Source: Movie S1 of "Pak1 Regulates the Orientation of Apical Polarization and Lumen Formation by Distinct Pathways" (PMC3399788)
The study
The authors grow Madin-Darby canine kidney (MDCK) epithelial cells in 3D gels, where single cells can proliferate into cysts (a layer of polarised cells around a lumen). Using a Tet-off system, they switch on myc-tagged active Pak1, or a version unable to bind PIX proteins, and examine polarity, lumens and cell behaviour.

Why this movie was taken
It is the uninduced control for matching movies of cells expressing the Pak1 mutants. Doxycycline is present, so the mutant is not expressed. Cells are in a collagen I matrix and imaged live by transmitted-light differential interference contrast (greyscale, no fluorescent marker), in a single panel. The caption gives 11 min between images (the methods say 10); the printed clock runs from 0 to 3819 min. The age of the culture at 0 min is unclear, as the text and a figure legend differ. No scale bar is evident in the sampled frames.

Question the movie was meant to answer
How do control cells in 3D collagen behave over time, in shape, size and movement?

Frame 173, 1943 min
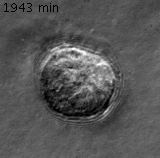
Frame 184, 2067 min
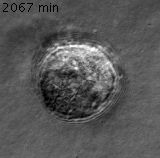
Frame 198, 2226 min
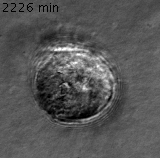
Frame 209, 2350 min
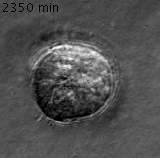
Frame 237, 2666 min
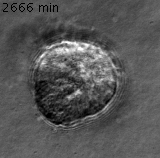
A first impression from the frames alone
The rotation stops within about an hour, as thin surface processes appear, and does not resume. Seen: the cells still turn about 6° per image at 2226-2300 min, slow through about 2305-2340 and reach about 1° per image by 2350. Thin refractile streaks stand beside one pole during the slowdown. A little further creep ends by about 2500 min, and orientation is then kept to 3819 min with a lasting low bulge and a flatter flank. Inference: an abrupt stop suggests a switch, such as a firm matrix anchor, loss of shared crawling direction, or basement membrane maturation, more than a gradual loss of motor power. The order in time does not prove cause. A PIX-Pak1 adhesion pathway is a plausible place for such control.

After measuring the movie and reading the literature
Control kidney-cell ball stops turning for good
In the one control movie, a ball of normal kidney cells in collagen turned steadily for about 18 hours, slowed to a stop over roughly two to three hours and did not turn again in the remaining 22 hours, although the paper describes control rotation as persistent.

What cannot be tested comes first: there is one control cluster, one focal plane and no marker, so neither the cause of the stop nor its generality can be settled here.

Small balls of MDCK cells in collagen often turn as a body. The paper uses Movie S1 as its normal case and says control cysts show 'extensive and persistent' rotation. In this movie (1 of 1 control cluster) the rotation ends. Two measurements of interior texture, one validated on synthetic turns, show counter-clockwise turning from about frame 110, mostly at 3-8 degrees per image, then a fall to zero. Frames 183-202 average -4.3 degrees; 205-208 average -1.7; 209-216 average -0.9; the remaining 120 or so frames average zero with a net change under one degree. Background subtraction, drift and repeated frames do not explain it. Texture holds together better from image to image afterwards, which argues against a fast turn about a hidden axis.

The abruptness is less secure. The best fit has a drop at 2293-2305 min and a tail to about 2440 min, but exponential slowing from frame 200 without a jump is only four AIC units worse, and speed had been declining since frame 160. The first reader's 'switch' is therefore possible, not shown.

The processes are real. A thin radial streak appears at the lower left in frames 201-202 and 205-208, and stubs recur until about frame 240; that sector was quiet before. The old gel shadow is upper left, so the stated location is wrong. The streaks come 35-45 min before the steepest fall, but the outline there changes from about frame 197, and the slowing itself may begin at frame 200. Order in time is therefore not settled.

Anchoring is weakly supported. The streaks come and go. In S3, a PIX-binding-deficient Pak1 cluster kept turning for about 17 images with a much larger tail, then slowed gradually and partly restarted. I lean towards loss of a shared crawling direction, with basement-membrane maturation the main rival, since controls have a laminin rim by day 5. Nothing here bears on PIX-Pak1 control.

The passages I read do not report the arrest, and Figure 4A stops at about 1819 min, before it happens. 'Persistent' thus fits only the first 60% of the movie. The nearest opened paper shows MDCK cysts in collagen switching from rotation to protruding invasion after HGF. What is left as new is one unstimulated cluster that stopped by itself and stayed stopped. The decisive test is stop times in many control clusters with live laminin and actin.

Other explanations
1. Processes act as a mechanical anchor (first reader). For: near-coincident timing, same site as the bulge. Against: they come and go between frames, and in S3 a far bigger tail coexisted with turning for about 17 frames (241-258), although S3 is a mutant and the interior may slide past the tail cells. Not tested. Probability 0.12.
2. Basement-membrane or lumen maturation, or size, reduces traction. For: controls have a continuous laminin rim by day 5 (Figure 7E,G); the decline from the peak near frame 160 and an exponential slowing without a jump both fit a gradual cause. Against: no live laminin; area grew smoothly through the stop (about 7700 to 8200 px, frames 181 to 211), so no size threshold is visible. Probability 0.29.
3. Continued rotation about a hidden axis. Against: higher texture persistence and no mean flow after the stop. Probability 0.07.
4. Imaging or culture deterioration. Against: no jump at the arrest, growth continues to about frame 270. For: growth then plateaus and the background becomes uneven late (background SD rises to 10-13 after about frame 300). Probability 0.10.
5. Division or another cell event: a bright round body is seen inside at frames 198-206, not identifiable. Probability 0.02.

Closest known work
Nearest opened: PMC12714399 (selected passages): MDCK cysts in collagen I are rotational or non-rotational before HGF; after HGF about 60% become invasive with protrusions and matrix deformation. Same: cell line, gel, rotation giving way to protrusion. Left as new: one unstimulated cluster followed long enough to see its own rotation end and stay ended for 22 h.
PMC10903482 (passages): human mammary alveoli in collagen rotate nonstop and rarely reverse; an E-cadherin-blocking antibody (HECD1) brings branch migration to a standstill in about 15 h. Differs: tissue; the stop is drug-induced.
PMC7903752 (passages): rotating and non-rotating pancreas organoids side by side; no arrest seen in the passages read.
PMC10039078 (passages): MCF10A spheroids rotating, with velocity waves; no arrest seen in the passages read.
PMC10259515 (abstract only): zebrafish neuromast cell-pair rotations, ephemeral in vivo.
PMC11829772 (abstract only): Drosophila egg chamber rotation; established knowledge that it is developmentally time-limited.
Tanner 2012 and Wang 2013 (mammary acini rotation and laminin) were not available; both are likely places for a prior report of arrest and remain unchecked.

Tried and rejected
Background-subtraction artefact (raw and global-mean versions agree); repeated or spliced frames and drift; fast hidden-axis rotation. Linear and logistic slowing fit worse, but exponential slowing without a jump was NOT rejected. Automatic segmentation of late S3 failed as the tail grew, so it was redone with hand-set centres; the two versions differ in size and frames 259-266 are unreadable in either. Early S1 speeds (before about frame 110) are noisy, so rotation onset is not claimed precisely. The outline kymograph is unreliable at the upper left because of the gel shadow and fringes. Not run: process severing, adhesion or laminin imaging, more control clusters, 3D tracking.

